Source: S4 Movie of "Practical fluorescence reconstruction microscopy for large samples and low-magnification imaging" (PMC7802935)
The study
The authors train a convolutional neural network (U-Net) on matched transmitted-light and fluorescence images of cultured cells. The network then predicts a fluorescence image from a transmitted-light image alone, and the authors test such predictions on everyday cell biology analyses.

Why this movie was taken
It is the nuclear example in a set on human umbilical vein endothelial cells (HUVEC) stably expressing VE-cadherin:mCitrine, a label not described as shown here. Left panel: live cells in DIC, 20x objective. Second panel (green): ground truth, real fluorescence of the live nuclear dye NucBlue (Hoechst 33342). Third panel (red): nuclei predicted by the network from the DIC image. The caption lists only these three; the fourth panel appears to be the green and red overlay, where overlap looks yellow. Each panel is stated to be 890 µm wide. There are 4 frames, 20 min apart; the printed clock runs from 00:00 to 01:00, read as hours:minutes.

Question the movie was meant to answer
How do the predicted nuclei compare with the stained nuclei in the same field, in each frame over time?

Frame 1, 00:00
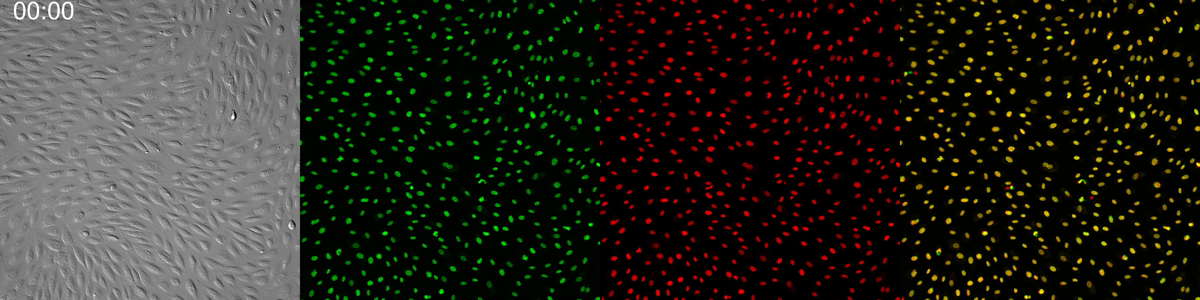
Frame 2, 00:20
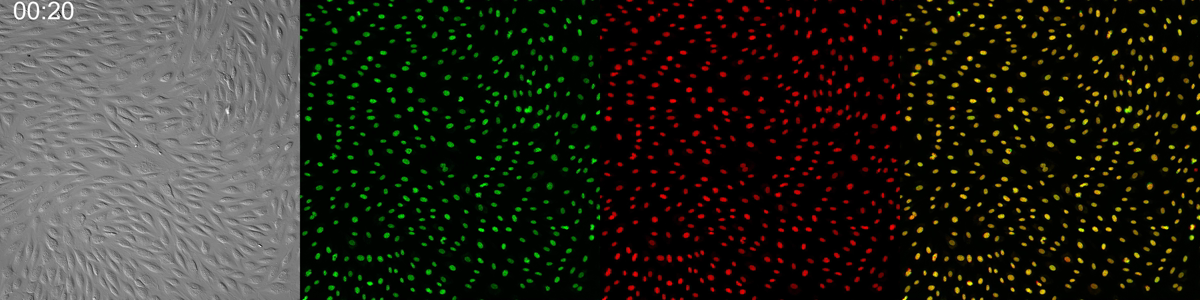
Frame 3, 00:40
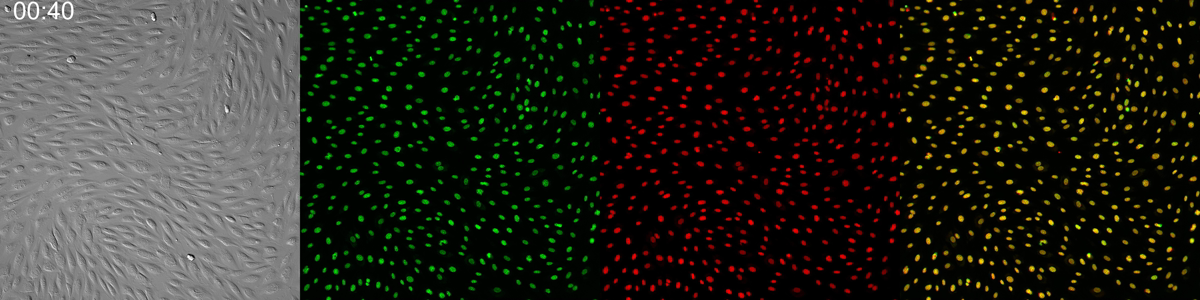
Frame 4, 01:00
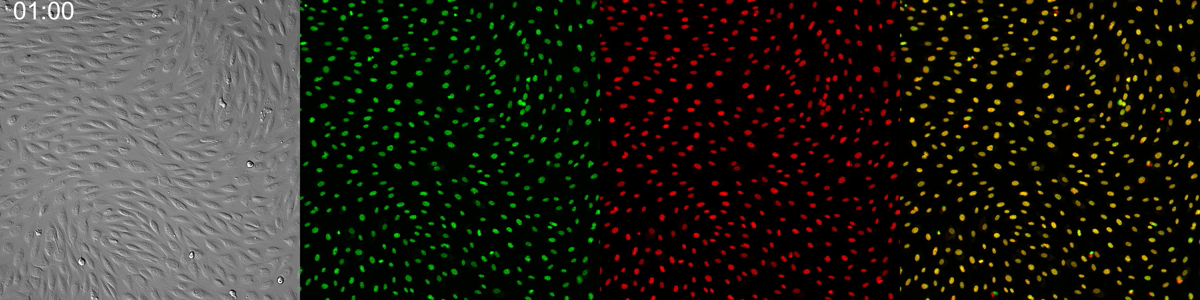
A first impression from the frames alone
Nuclei glide along their long axes, sometimes past opposed neighbours, while the patch pattern persists. Frames: nuclei move by a median of about 10 µm per 20 min, mostly along their long axes. Some neighbours pass in opposite directions, though more move together, and the patches and their curved meetings survive. Knowledge: confluent spindle-shaped cells can act as active nematics. Inference: the sheet may renew its positions while keeping its orientation field, which needs junctions that slip or re-form quickly. Nuclear shift could also partly be movement of the nucleus inside the cell.

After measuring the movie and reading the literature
Endothelial cells pass side neighbours without coordination
In one hour of one packed sheet of blood-vessel lining cells, cells tended to move with the neighbours at their two ends, but went the opposite way to a neighbour at their side about as often as chance (136 of 262 pairs), while the pattern of cell orientation barely changed.

Endothelial cells form a sealed sheet, yet the sheet can be fluid. The first reader saw nuclei gliding along their long axes, sometimes past opposed neighbours, in a lasting pattern of aligned patches. I tracked the nuclei in S4. What is missing comes first: cell outlines were not segmented, there is only one field for one hour, and no mechanism was tested.

The motion is real. Nuclei step about 10 µm per 20 min with little drift, and links preserve nuclear size. The axis preference is moderate: 43-56% of steps fall within 30 degrees, against about a third by chance. Over an hour 355 tracked nuclei travel a median net 26 µm with few reversals, while orientation turns by about 6 degrees. Of 677 neighbour pairs, 36% are lost. Positions change while orientation is kept.

The opposed passing needs correction. Side neighbours moved oppositely in 136 of 262 pairs, which is chance; by the reader's own refutation test, active counter-streaming is not supported across the field. End neighbours did so in 59 of 204, below chance. Along-axis motion correlates between end neighbours (0.29) and not between side neighbours (0.00), although side neighbours share their sideways motion (0.25-0.32).

Several results limit this. Random axes still give 0.23 against 0.07, so ordinary crowding explains much of the contrast. Quadrants differ: one side value is -0.19, hinting at local counter-motion, and in another quadrant the contrast is not significant. The key difference in a check has no significance test. MDCK nuclei show side correlation (0.20-0.46), but in an expanding sheet with less secure linking.

Do cells move, or only nuclei? S3 and S5 show the same field. Texture around 372 masked nuclei shifts the same way in 87% (VE-cadherin) and 92% (F-actin), and beside the cell in only 53% and 43%. Yet only 127 and 93 matched well, 13-17% of these stayed near zero (31% in DIC), and distant patches follow poorly. Whole-cell movement is favoured, not proven; junction slip is inferred.

The source passages and Fig 4 do not treat HUVEC motion; most other figures and supplements were not opened. The nearest paper, PMC9120158, already reports local coordinated domains, rapid neighbour exchange and similar speed in HUVEC. What is left is the side/end split in one field. Decisive test: segmented VE-cadherin outlines and nuclei every 1-2 min in several fields, comparing the coupling terms.

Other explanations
1. Nuclei shifting inside static cells: for, distant texture follows poorly and 13-31% of surrounding texture stays near zero; against, 26 µm median net travel, net/path 0.89, lasting neighbour loss. About 15% as main cause; some contribution likely. The decisive outline test was not done.
2. Independent walkers along a fixed axis, no coordination: predicts opposed side pairs at chance, but not end 0.29 or sideways 0.25. Rejected for the whole pattern.
3. Ordinary crowding or push-pull flow: longitudinal correlation exceeds transverse even with random axes (0.23/0.07). Explains much of the end/side gap; less readily why the transverse term is 0.00 across the axis and 0.17 along it, but that difference itself was not given a significance test. About 40% as sufficient for the coupling pattern.
4. Mislinking or drift: rejected.
5. Active counter-streaming: no excess in the whole field (136/262); possible in one quadrant (-0.19).

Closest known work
Nearest, opened: PMC9120158. HUVEC monolayers, Hoechst-tracked nuclei. On flat surfaces, local coordinated domains and swirling tracks; speed about 30 µm/h (here 26 µm median net per hour); neighbour exchange about 3 per hour, about 4 h with one neighbour; cell-scale shearing; cells treated as nematic; antiparallel streams 100-150 µm wide on grooves or under flow. Same: fluid, rearranging endothelial sheet with oriented motion. Left as new: splitting neighbour coupling into side and end in the local cell axis on an unpatterned sheet, not seen in the passages read.
PMC12518141 (opened): endothelial layers under flow as active nematics; orientation correlations split by direction, not neighbour velocities in the passages read.
PMC4268690 (opened): endothelial flow after division; no axis split in the passages read.
Abstracts only: PMC5738342, PMC6119192 (junction-associated lamellipodia, possible mechanism), PMC11459176 (model of friction and nematic order). PMC3148805, tried from memory, was not available.

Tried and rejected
Excess of opposed side pairs in the whole field (none). Drift and mislinking. S3 and S5 as replicates (same field). End/side gap as wholly due to the cell axis (random axes reproduce much of it). Distant texture as proof of outline motion (inconclusive). The list of 51 opposed pairs ending tens of µm apart is selected for opposed motion, so is illustration only. Montage of four pairs: too coarse to follow junctions, some tracks bend; not used as proof.

